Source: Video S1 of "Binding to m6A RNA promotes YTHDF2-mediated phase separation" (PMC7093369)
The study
YTHDF2 binds RNA carrying the m6A modification and is found in membrane-less cytoplasmic granules. The authors test, with purified protein and in cells, whether YTHDF2 can undergo liquid-like phase separation and whether m6A RNA affects this.

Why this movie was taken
It belongs to the basic description of the purified protein. There are no cells: the sample is recombinant YTHDF2 aa 230-383, the low-complexity, glutamine-rich region without the m6A-binding YTH domain. The related still-image assay used 23 µmol/L protein, 37 mmol/L NaCl and 10% PEG8000; whether the movie used exactly this mix is not stated. It is a single panel that looks like plain transmitted light, with no fluorescent marker mentioned. The red dashed circle was added by the authors to mark a region to watch. Frame interval, total time and scale are not given.

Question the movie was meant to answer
How do the bodies formed by this protein fragment behave over time, and is their behaviour that of a liquid or of a solid?

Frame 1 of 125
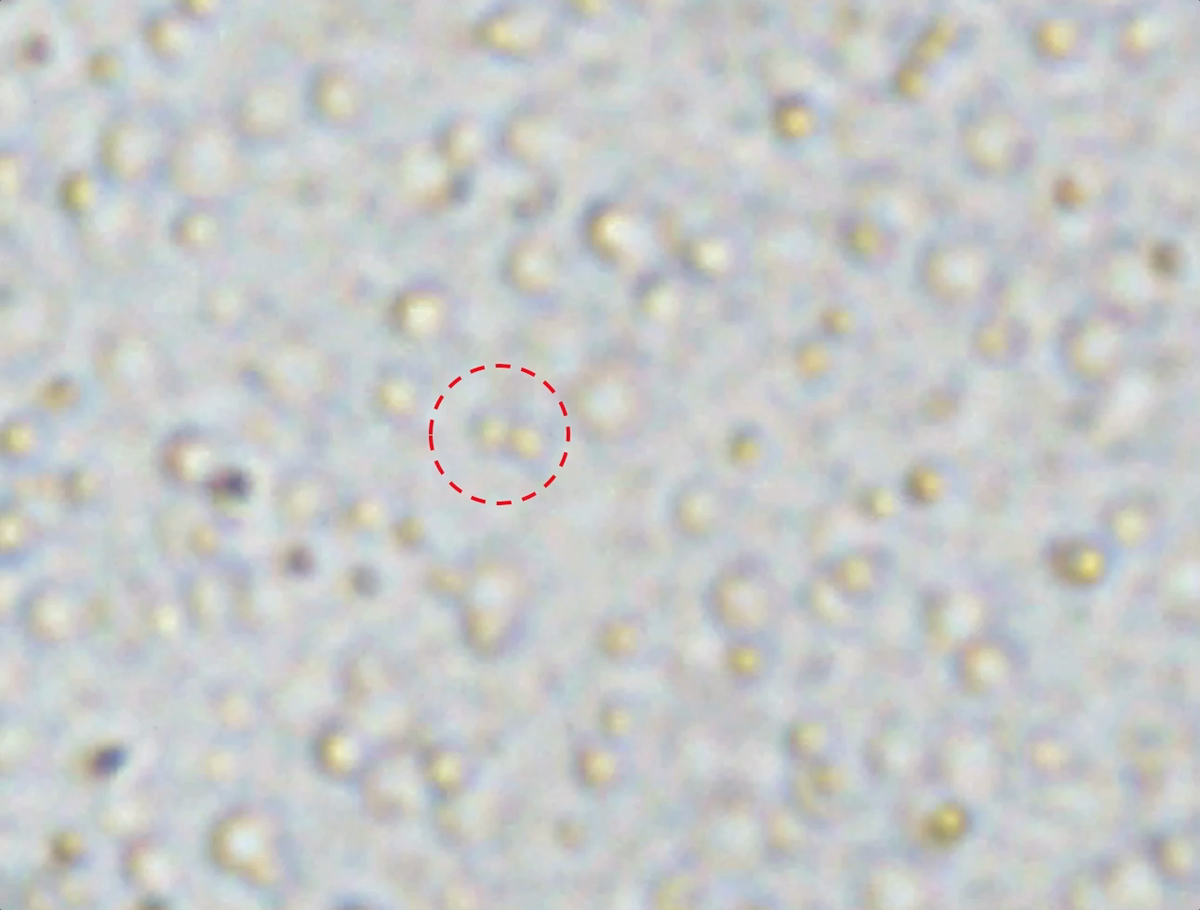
The purified YTHDF2 fragment has already separated into a dense, protein-rich phase and a dilute one. Many discrete, mostly rounded bodies are suspended in the buffer, visible without a label because concentrated protein refracts light more strongly than its surroundings. This glutamine-rich, low-complexity stretch is probably disordered. In similar proteins, many weak, short-lived contacts between chains hold such condensates together, and PEG, if present here as in the still assay, would favour them by crowding the protein. In cells, the missing YTH domain would add m6A-RNA binding; here neither RNA nor that domain is needed for the bodies to form.

Rounded outlines suggest that surface tension shapes the bodies, but a single frame cannot exclude gelled spheres or compact aggregates. Their differing brightness and sharpness partly reflect depth in the sample, so apparent size is a poor guide to volume, and some overlapping pairs may lie at different heights.

The decisive test is what happens on contact. In the circled region, two small bodies of similar size sit side by side, still individually distinguishable. If they are liquid, they should merge and relax into one larger sphere; solid particles would stick while keeping their outlines, or drift apart.

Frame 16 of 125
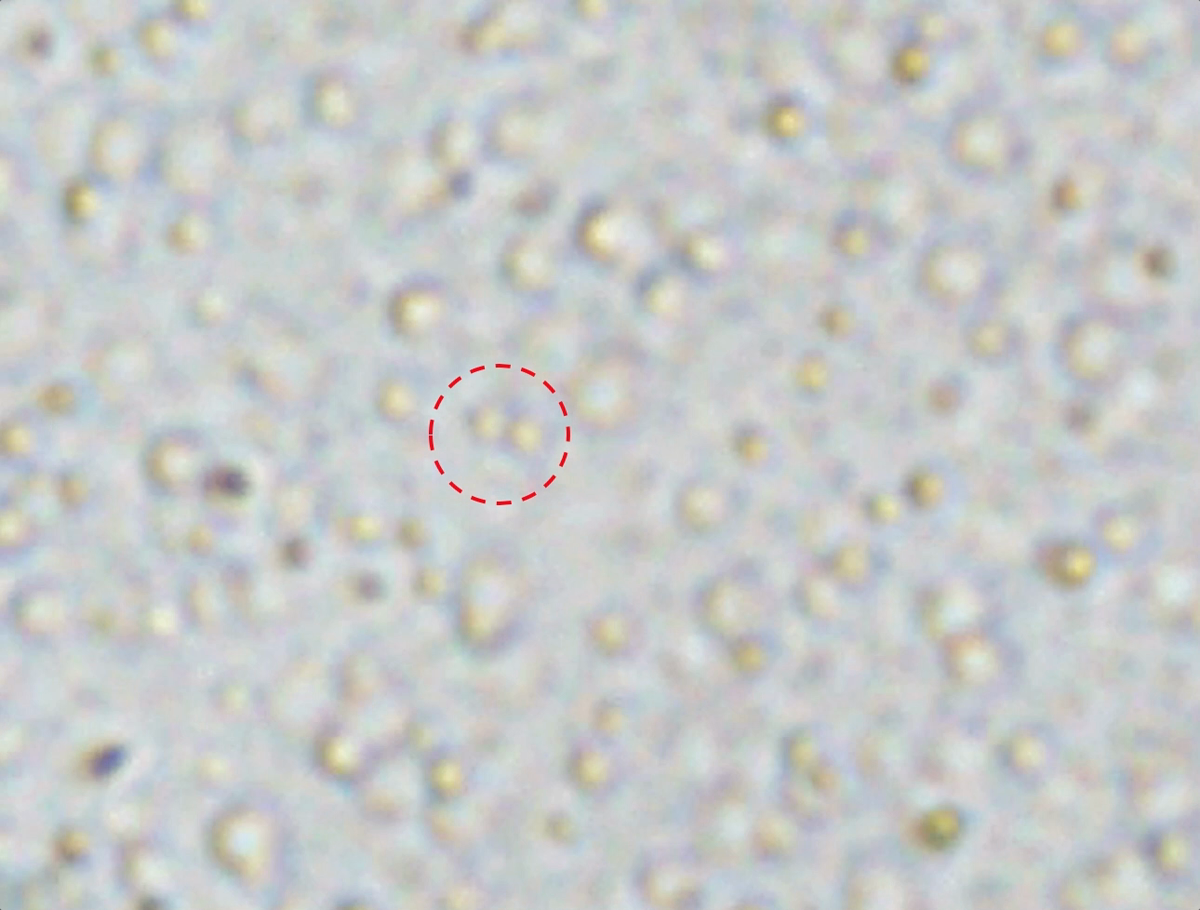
The first good sign of liquid behaviour comes outside the circle. Near the upper edge, a short chain of touching bodies draws its lobes closer together through frame 12. At frame 16 its main part is one compact, round body near the chain's former middle, while the outermost tip stays beside it as a separate, paler body. Coalescence of the larger lobes is the likeliest reading: once their protein phases connect, surface tension pulls them toward a sphere, which requires chains inside to exchange contacts and flow. The movie holds each picture for about four frames, so the rounding falls within a single real time step and its speed is only bounded. Slow draining of the buffer film and slow flow of the protein through a neck are both possible before it. A chain tipping end-on could look similar, but that would not easily leave its tip behind at the side, so fusion is favoured without being decisive.

The circled pair remains two separate bodies with a similar gap. They have probably not made true contact, so their persistence does not argue for a solid. Most other bodies only jiggle or drift slightly.

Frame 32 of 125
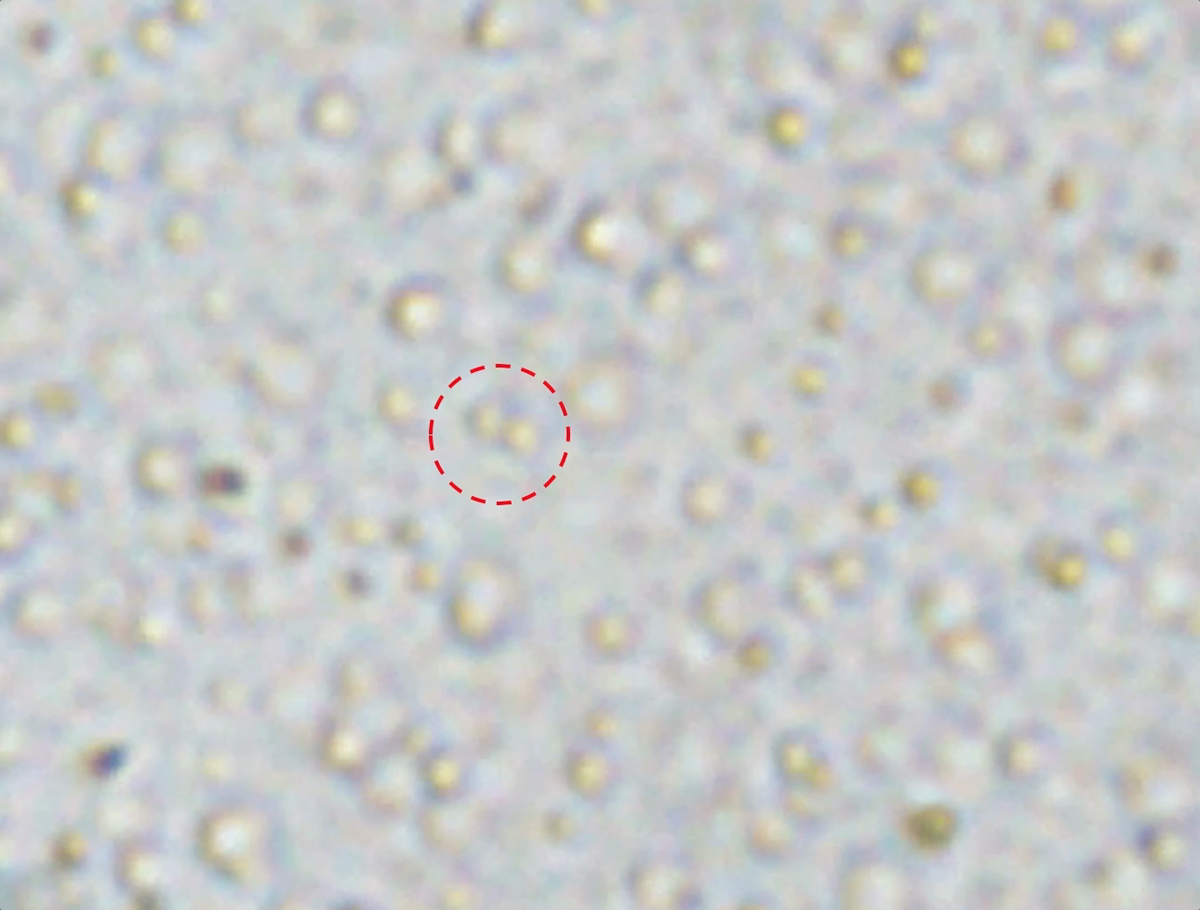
The droplets are mostly in the slow, waiting part of the process: they diffuse and meet, but I see no clear new merger. The circled pair stays paired and still shows two separate centres, which seem to move slightly closer in the last few frames. That could mean the buffer film between them is thinning, or just Brownian jitter or a tilt of the pair, and no protein bridge can be resolved.

Several other touching or overlapping pairs also keep two centres, and one oval body below the circle keeps its shape. If these bodies truly touch, such persistence would favour a gel-like or slowly relaxing material; if they merely overlap at different depths, it says nothing about fluidity. Depth does matter here, because a few large, pale bodies become easier to see, probably by drifting toward focus rather than by growing. The liquid interpretation therefore remains plausible but is not strengthened.

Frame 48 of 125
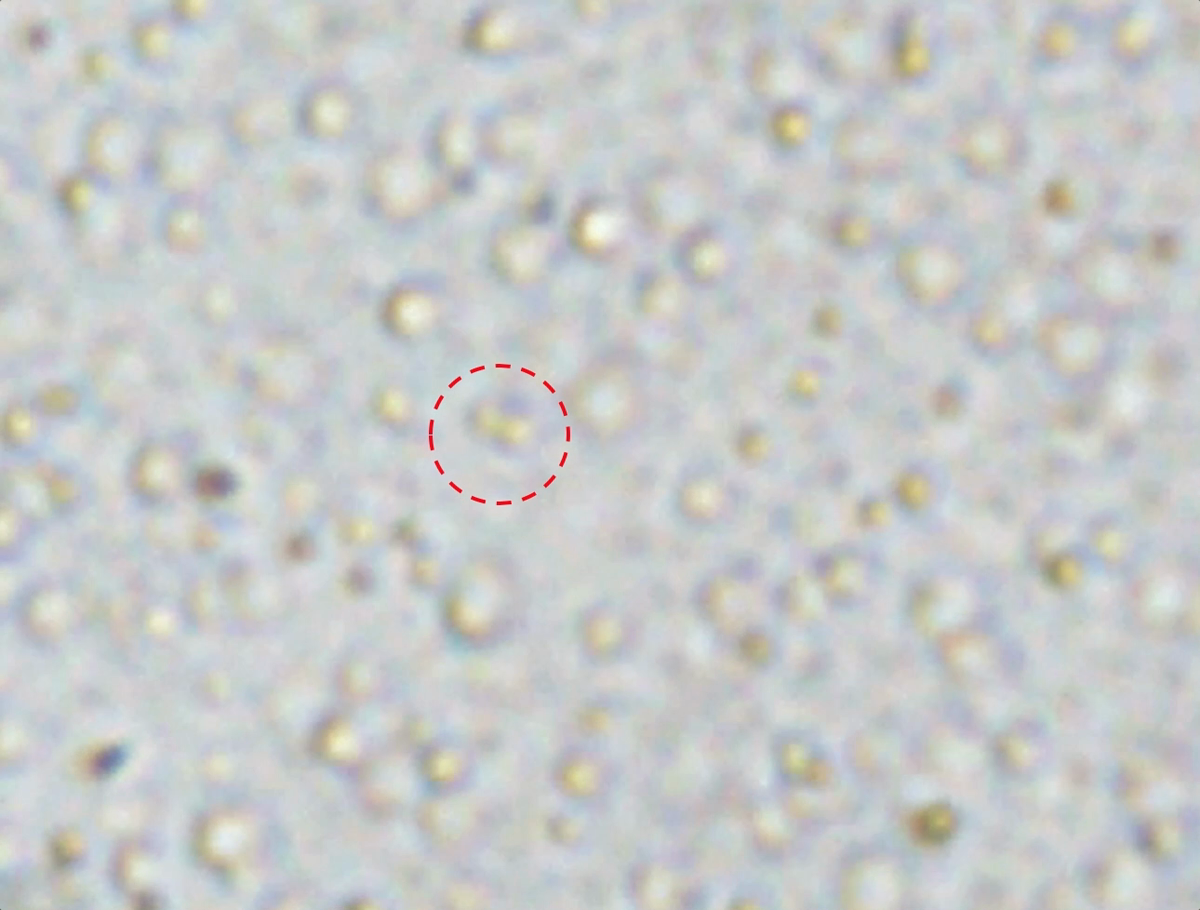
A probable fusion opens this interval, above and to the right of the circle. A bright droplet with a pale lobe at its side, elongated in every picture until frame 36, appears at frame 37 as one compact, brighter body, with its elongation falling from about 1.6 to 1.1. It stays single and fairly round through frame 48. Surface tension acting on joined, flowing protein would do this; the pale lobe leaving focus is possible, but would not by itself explain why the bright centre shifts toward its partner and brightens.

The circled pair has moved from merely neighbouring to apparent contact. Its centres draw together from frame 37, and by frames 44-48 the space between them has filled in, giving one short, dumbbell-like outline about 2.3 times longer than wide. The buffer film has probably thinned or broken, letting the two protein phases join through a neck. A pair tilting in depth would also shorten the spacing, so the neck is not yet proof. If the bodies are liquid, surface tension should now widen the neck and round the pair; a gel would stall in this shape.

At the right, a small body shifts against a paler, larger partner until the two are easier to tell apart, so that pair was probably overlapping or only loosely associated.

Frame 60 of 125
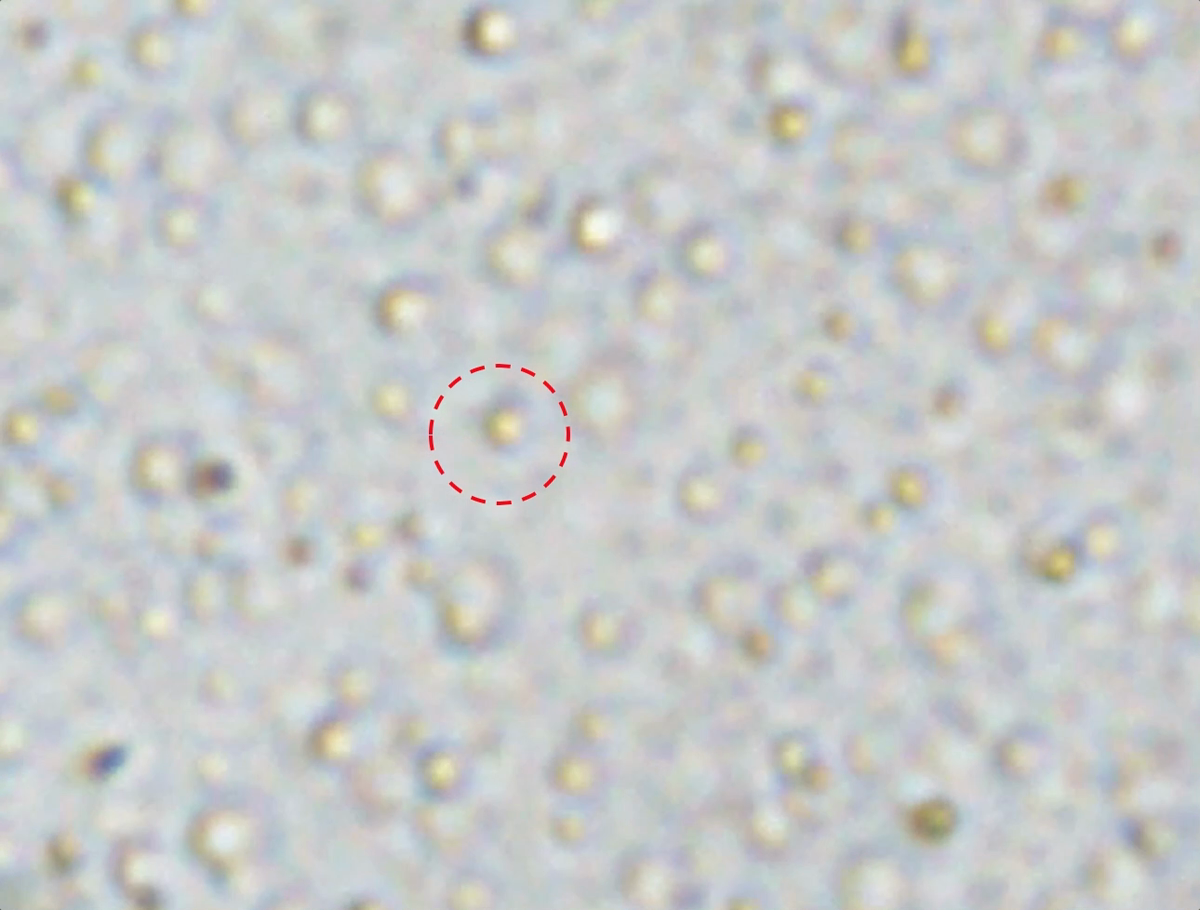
The circled pair has now become one compact, round body, the clearest sign so far that the YTHDF2 fragment forms liquid droplets. The short dumbbell persists through frame 55, and at frame 56 a single, higher-contrast centre sits between the two former positions and stays round through frame 60. The elongation falls from about 2.3 to 1.1. The most likely sequence is that the protein phases had already joined through a narrow neck, and surface tension then pulled them into a sphere as chains inside swapped partners and flowed. A gel should have stalled as a dumbbell.

The dumbbell lasted several successive pictures before the final rounding, which fell within one. The wait could be a thin buffer film still holding the droplets apart, or viscous protein slowly widening a real neck; this movie cannot tell which step is slow. A pair tipping end-on could also look like one body, so it matters that the single shape lasts.

At the right, the small body slides back over its paler partner, which could be overlap or early contact. Several other close pairs keep two centres, so proximity alone does not produce fusion.

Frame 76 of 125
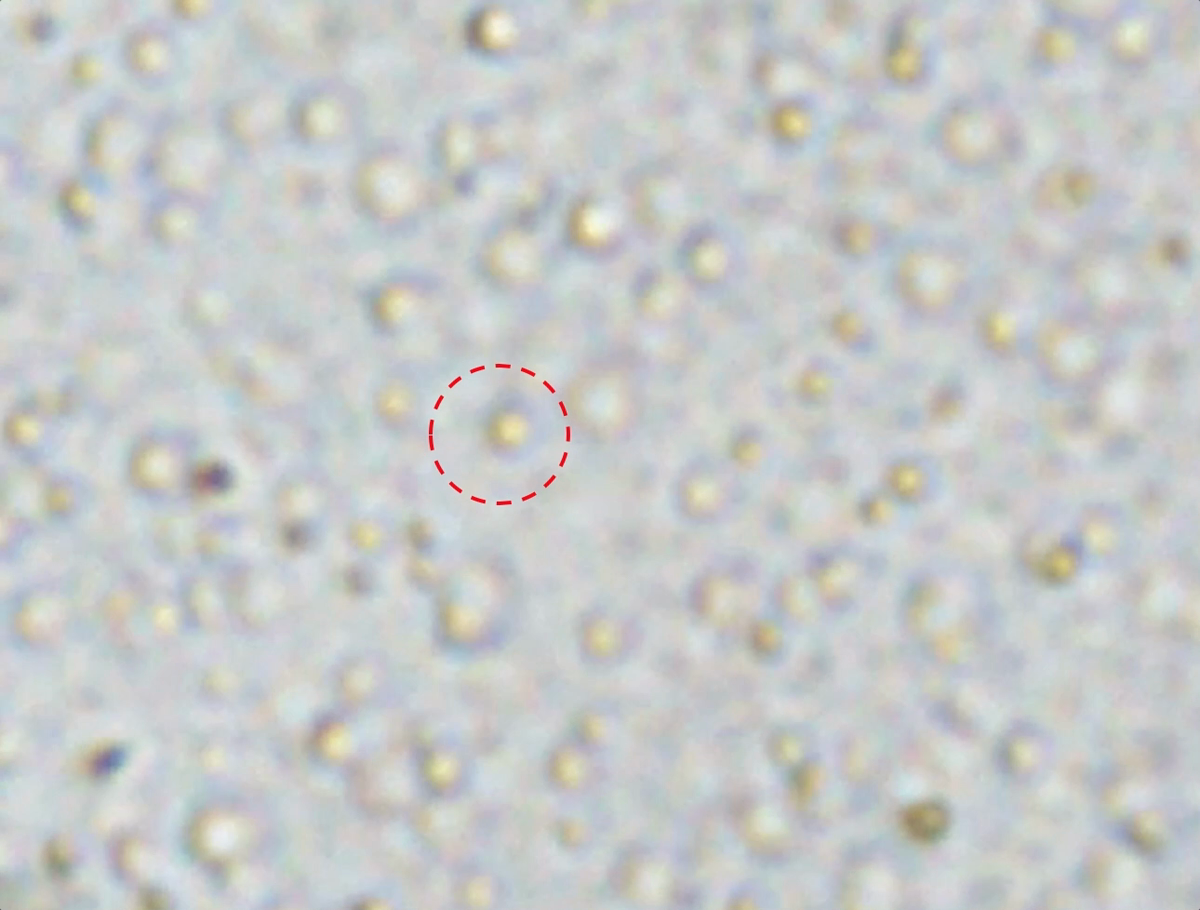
The circled droplet has settled into a stable state: it stays a single, round body throughout this interval, drifting only slightly, and no second centre reappears. That persistence strengthens the coalescence reading. A pair of unfused bodies tipped end-on should keep rotating by Brownian motion, and would probably have shown two centres again by now. A sphere is the shape with the least surface for its volume, so once the two protein phases have joined and relaxed, surface tension has nothing further to change. Its dark rim looks more even by the end, which could be late rounding or just a small focus shift.

Elsewhere I see no clear new fusion. Several close pairs, including the small body over its paler partner at the right, keep two centres, and one small pair at the lower right becomes easier to resolve. The oval body below the circle also keeps its shape; it may be two droplets overlapping in depth, but if it is one body, it argues against uniformly fast relaxation.

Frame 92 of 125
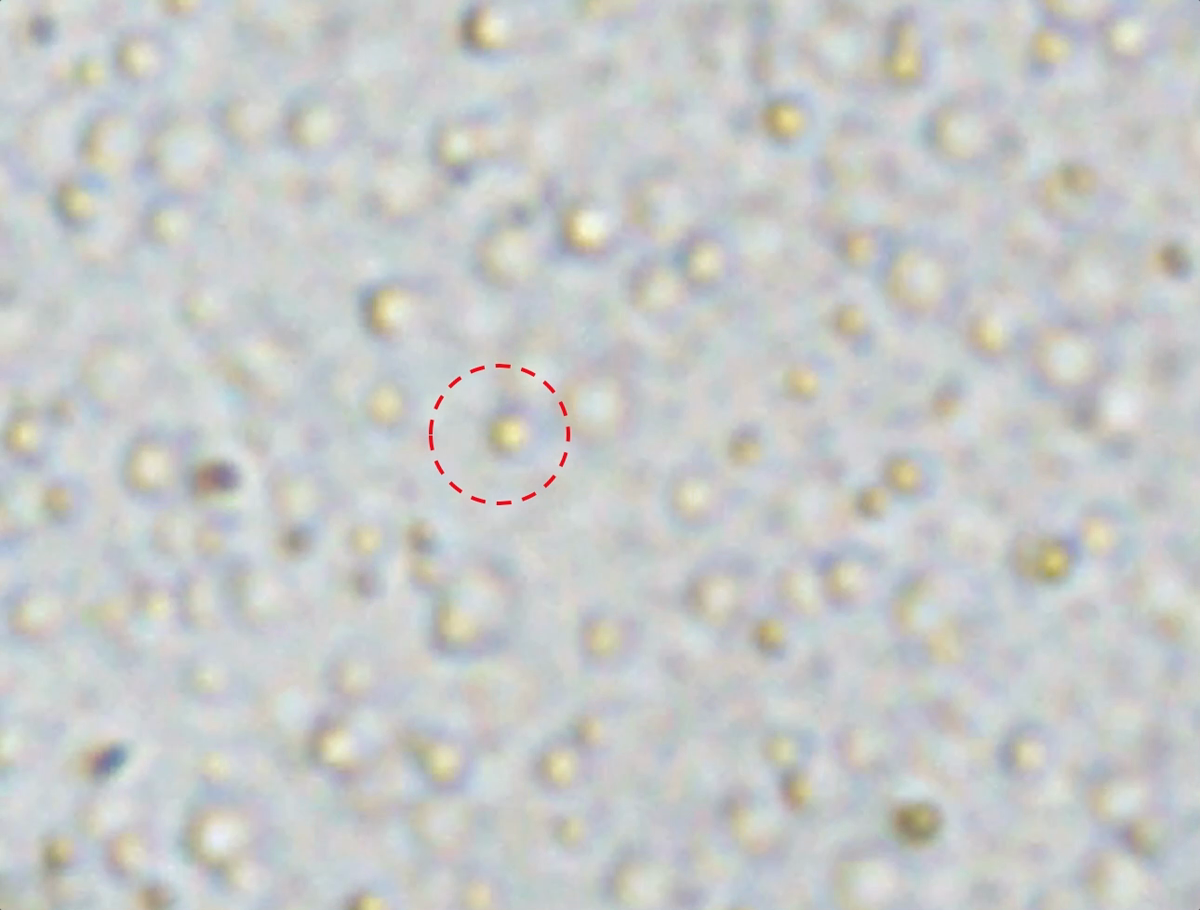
The droplets are again mostly in the waiting phase, with no clear new fusion. The circled droplet stays single and round, drifting only slightly, so the merged state has now lasted well beyond the joining step, as expected once surface tension has minimised its area.

Around it, close pairs still keep two centres. At the right, the small body shifts over its paler partner without being absorbed, so the two probably lie at different depths or remain separated by a buffer film. Near the upper edge, the round droplet that formed from the chain becomes one half of a stacked pair. This need not mean that it has split: the paler tip left beside it after the earlier merger was visible for many frames, dimmed, and now lies closer and directly in line with it. The droplet's own rounded centre persists, so the second centre is most simply that neighbour drifting back into focus and toward contact. A large pale body above and left of the circle fades in place, probably leaving focus rather than dissolving.

The unchanged oval body below the circle still leaves open whether all this protein relaxes equally fast.

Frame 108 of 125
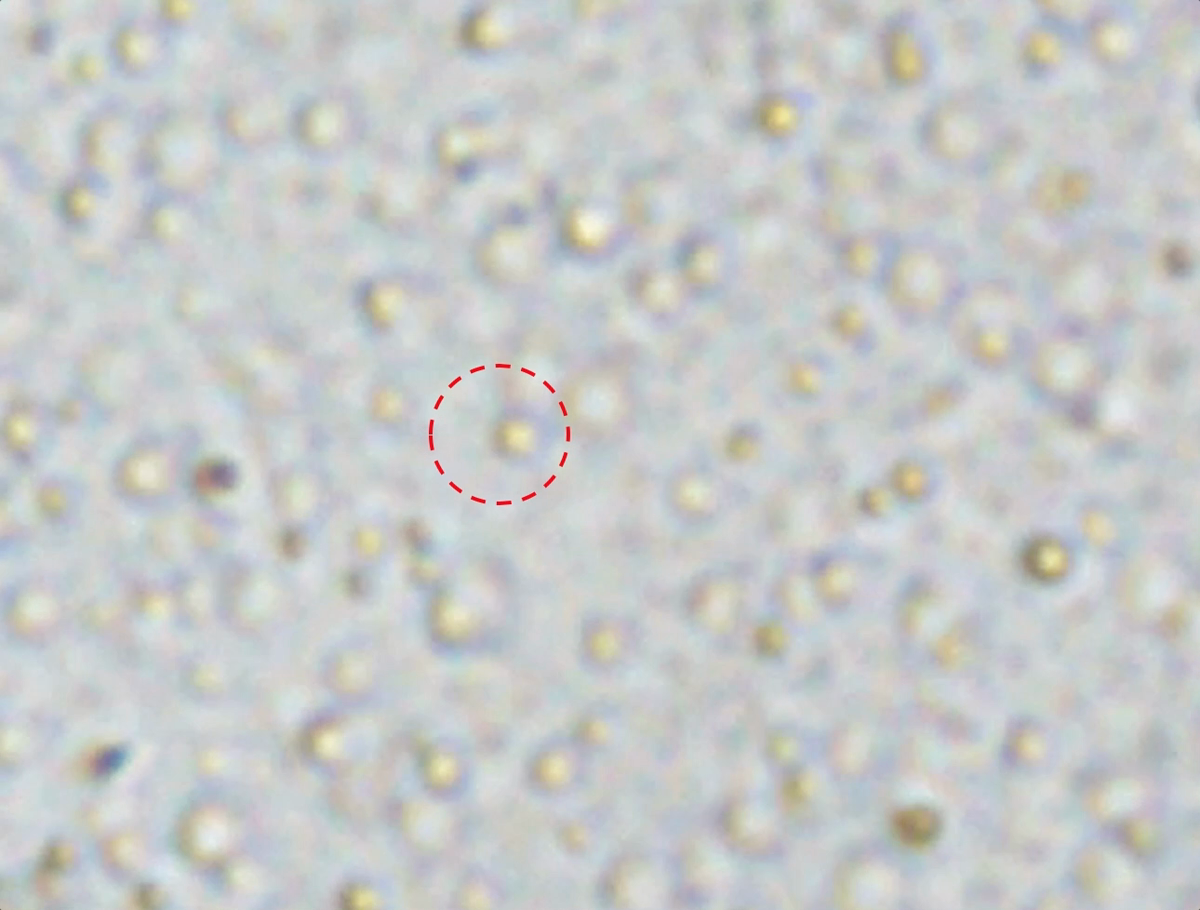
A second close-up fusion now appears to take place, in the pair at the right that had stayed unmerged for so long. The small droplet still sits off-centre on its paler partner through frame 95. At frame 96 one body with a single centre replaces them, with a broader dark rim than the small droplet had. By frame 100 it is round with an even rim, a form it keeps through frame 108. The likeliest sequence is that the protein phases connected, and surface tension then rounded the joined body while its chains exchanged contacts and flowed. This favours a buffer film, rather than different depths, as the reason the pair persisted. The change falls within one real time step, so the rounding takes no longer than that. Perfect alignment in depth could mimic fusion, but the lasting round shape argues against it.

The stacked pair near the upper edge also changes: its two centres at frame 100 blend into one smooth oval by frame 104, which is still oval at frame 108. This may be the chain's leftover tip joining its droplet and relaxing more slowly than the other fusions, although a turning pair is not excluded.

The circled droplet remains single and round. Other close pairs and the oval body below the circle persist, so fluidity need not be uniform.

